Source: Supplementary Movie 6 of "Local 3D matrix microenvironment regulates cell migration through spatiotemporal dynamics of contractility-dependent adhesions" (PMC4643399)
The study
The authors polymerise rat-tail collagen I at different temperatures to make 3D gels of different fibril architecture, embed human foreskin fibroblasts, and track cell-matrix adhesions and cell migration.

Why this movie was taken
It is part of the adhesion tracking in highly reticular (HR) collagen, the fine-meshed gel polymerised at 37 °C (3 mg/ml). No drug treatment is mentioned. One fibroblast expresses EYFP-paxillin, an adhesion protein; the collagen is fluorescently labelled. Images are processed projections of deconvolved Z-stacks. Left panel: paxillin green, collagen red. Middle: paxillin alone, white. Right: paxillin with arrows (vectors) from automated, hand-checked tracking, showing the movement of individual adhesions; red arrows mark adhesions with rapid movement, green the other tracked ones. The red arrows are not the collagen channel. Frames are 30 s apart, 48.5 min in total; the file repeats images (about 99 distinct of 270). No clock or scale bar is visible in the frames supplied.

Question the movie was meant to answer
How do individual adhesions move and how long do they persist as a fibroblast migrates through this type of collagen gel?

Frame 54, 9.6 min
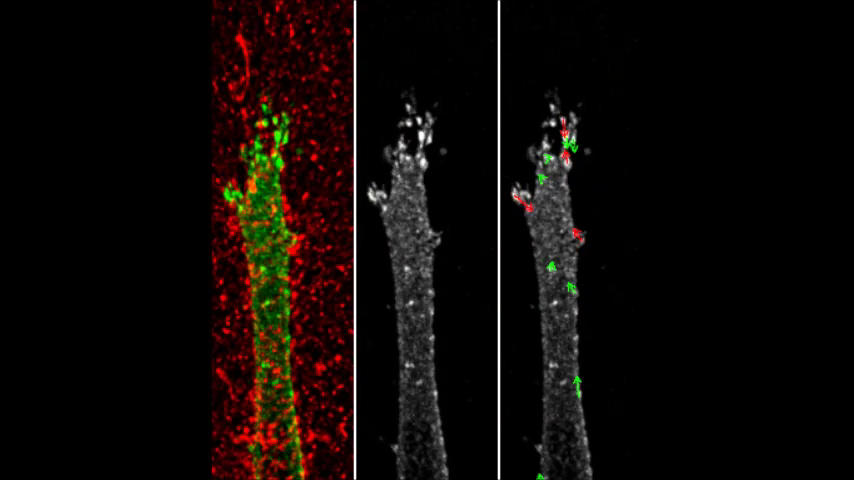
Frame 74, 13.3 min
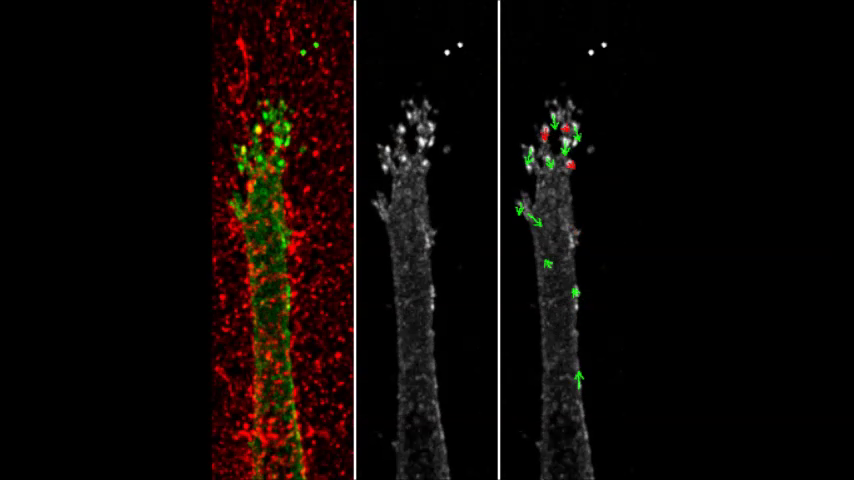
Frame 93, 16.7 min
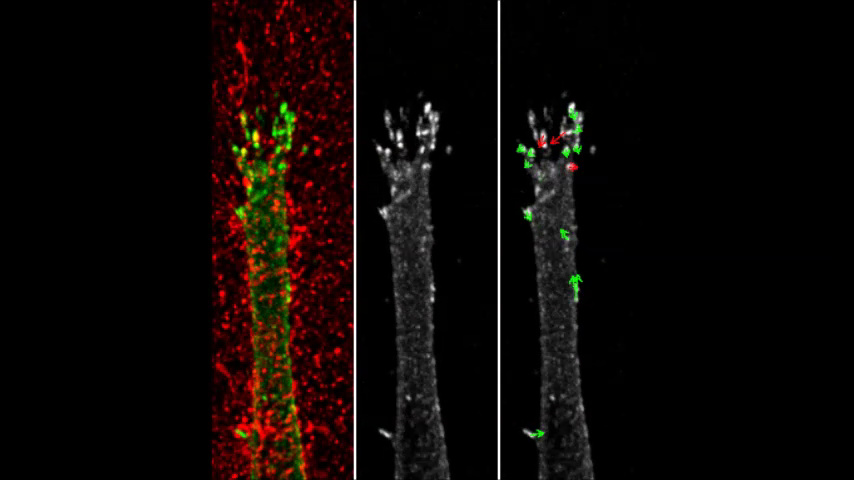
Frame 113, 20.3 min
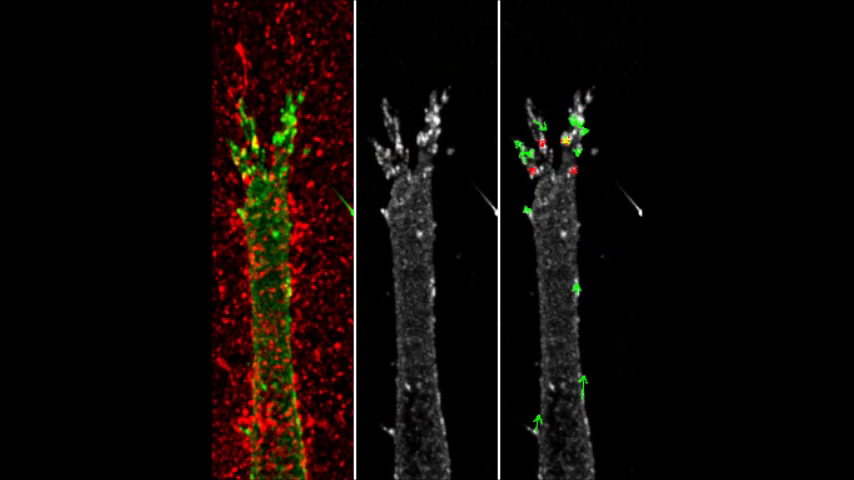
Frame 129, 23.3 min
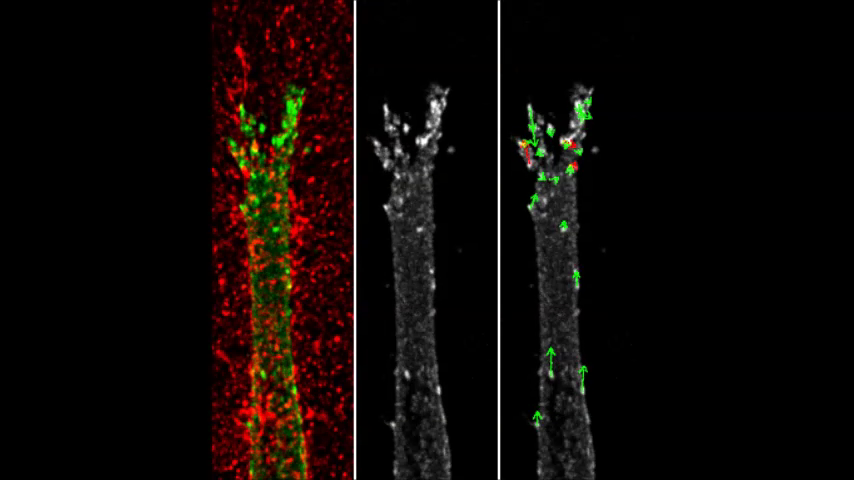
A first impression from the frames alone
A paxillin-poor, punctum-studded interior zone advances through the shaft faster than the matrix beside it. Seen: a dim zone at the rear of the view at about 10 min has a front that moves to mid-shaft by 48.5 min. It keeps advancing after about 35 min, when the flanking collagen and flank grips nearly stop. The zone is mottled, with dark patches and small paxillin-bright puncta, so it may be organelle-rich cytoplasm, the nucleus, or both. Known: fibroblasts in 3D can pull the nucleus forward by actomyosin, and in some matrices this raises pressure ahead of it (the nuclear piston). Inference: this cell may move a large internal compartment toward its anchored tip separately from shaft shortening. The advance during the matrix lull argues against passive carriage. The background mentions adhesions only, so this is outside the movie's stated aim.

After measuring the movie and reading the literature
Likely cell nucleus slides forward inside a fibroblast
In the one cell that could be measured, a dark patch that is probably the nucleus moved toward the tip about 1.6 to 1.9 times as far as the collagen beside it, but it kept pace with that collagen during most of the pause when it was said to move on alone.

What is missing comes first: one cell, no nuclear label, no Z-stack, no perturbation, and no second cell in which slip could be measured. Everything about cause is therefore untested.

A fibroblast crawling through fine collagen has a paxillin-poor patch that enters the bottom of the frame and travels toward the tip. It is real. Its front can be followed from row 451 to row 312 with steady contrast, using a threshold scaled to the shaft so that fading does not create it. Repeated images were removed first, leaving 97 time points.

What is it? It has a rounded front, a weak but closed rear, a length of about 12-16 um, and sits where the shaft is wider. The same reporter shows a plain dark oval nucleus in 2 of 2 whole-cell movies and in Fig. 7d,e, though in another gel type; Movie 5 shows no clear oval. I infer that the patch is the nucleus and the bright dots are adhesions on the cortex above and below it.

Does it outrun the matrix? In this cell, overall, yes. Between 10 and 48 min the front went 103-107 px (about 16 um); collagen beside the cell, from the same starting row, went 57-66 px, and surface paxillin texture 77 px.

The first reader's key timing fails. In the lull, 34-44 min, front and collagen crept together, 0.33 and 0.34 px per frame. The excess came mainly before 22 min and in one step in the last four minutes (3.12 against 0.75). Other measurements also speak for carriage: in 22.5-34 min the front barely outran the surface texture (32-35 against 32 px), and the rear edge moved only about as far as collagen would carry it. In the last step the front passed between nearly stationary dots, so lengthening or unmasking may explain it. The lull argues for coupling to the matrix; the case against pure carriage rests on total front displacement, and collagen above or below the cell might move faster than the flanks.

The source paper reports matrix near the cell body pulled forward and contractility-dependent translocation. Its Fig. 5 shows this cell but analyses only the tip. Figs 1, 3, 4, 6, 8 and the supplementary figure pages were not viewed because the calls ran out. Forward nuclear movement and the nuclear piston are established, and saltatory nuclear movement in collagen is known in tumour cells. This is one cell showing ordinary nuclear translocation, with a modest slip of the front past the flanking matrix.

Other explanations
1. Organelle-rich, paxillin-poor perinuclear cytoplasm, or a mixture at the front edge (about 12%). For: mottling, irregular front. Against: closed oval, nuclear size, sister movies. Deciding test (nuclear/organelle label) not available.
2. Focus or thickness effect (about 3%). Against: deconvolved Z-projection; the cell is wider where it is dark; front contrast is stable although shaft intensity falls from 41-52 to about 33. Deciding test (Z-stack) not available.
3. Passive carriage with the matrix as the whole story (about 20%). For: match in the 34-44 min lull, rear edge at about matrix rate, small gap to paxillin texture in mid-movie. Against: 103-107 v 57-66 px overall. Collagen just above or below the cell might move faster than the flanks; not measurable in projections.
4. The late step is nuclear elongation, or fading of surface puncta that had masked the front (about 45% for that step). For: front advances while rear does not, stepping from one punctum row to the next.

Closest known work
Nearest opened: PMC4643399 (source, passages read): anterograde matrix and contractility-dependent cell-body translocation are the same; I found no measurement of nuclear slip against local collagen.
PMC6627020 (passages read): HT1080 nuclei in 3D collagen and pores move saltatorily, with speed peaks on shape recoil. Same: uneven speed with shape change. Differs: tumour cells; here the zone lengthens rather than rounds.
PMC6158345 (passages read): review; cortical contractility and nuclear pistoning form lobopodia (citing Petrie 2014, 2017); fibroblast nuclei partly pulled forward by actomyosin in 2D.
PMC6527386 (passages read): review; nesprin-3-dependent forward nuclear movement can act as a piston in 3D.
PMC5216963, PMC9110550 (abstracts only): myosin IIB or actomyosin in nuclear translocation in 3D collagen.
Petrie 2014 and 2017 were not found by the search and not opened.
Left as new: only a one-cell measurement of front displacement against collagen tracked in the same frames.

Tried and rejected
First front detector was noisy and crashed; not used. First step-fit script failed on empty rows. Row-by-row core-texture tracker had low correlation (0.4-0.77) and was used only as background; it showed little or no core excess over the flanks in several windows (for example rows 420-450, 22-46 min), which also speaks for carriage of the surface. Nuclear slip in Movie 9 was attempted and abandoned: the crop cut off the cell body, so the one possible repeat was not obtained. The reading that the zone keeps advancing throughout the matrix lull was rejected. Thin or out-of-focus shaft was judged unlikely because the shaft is wider there. Early threshold crossings (0.15) before about 13 min scatter by up to 20 px, so early rates are less secure.

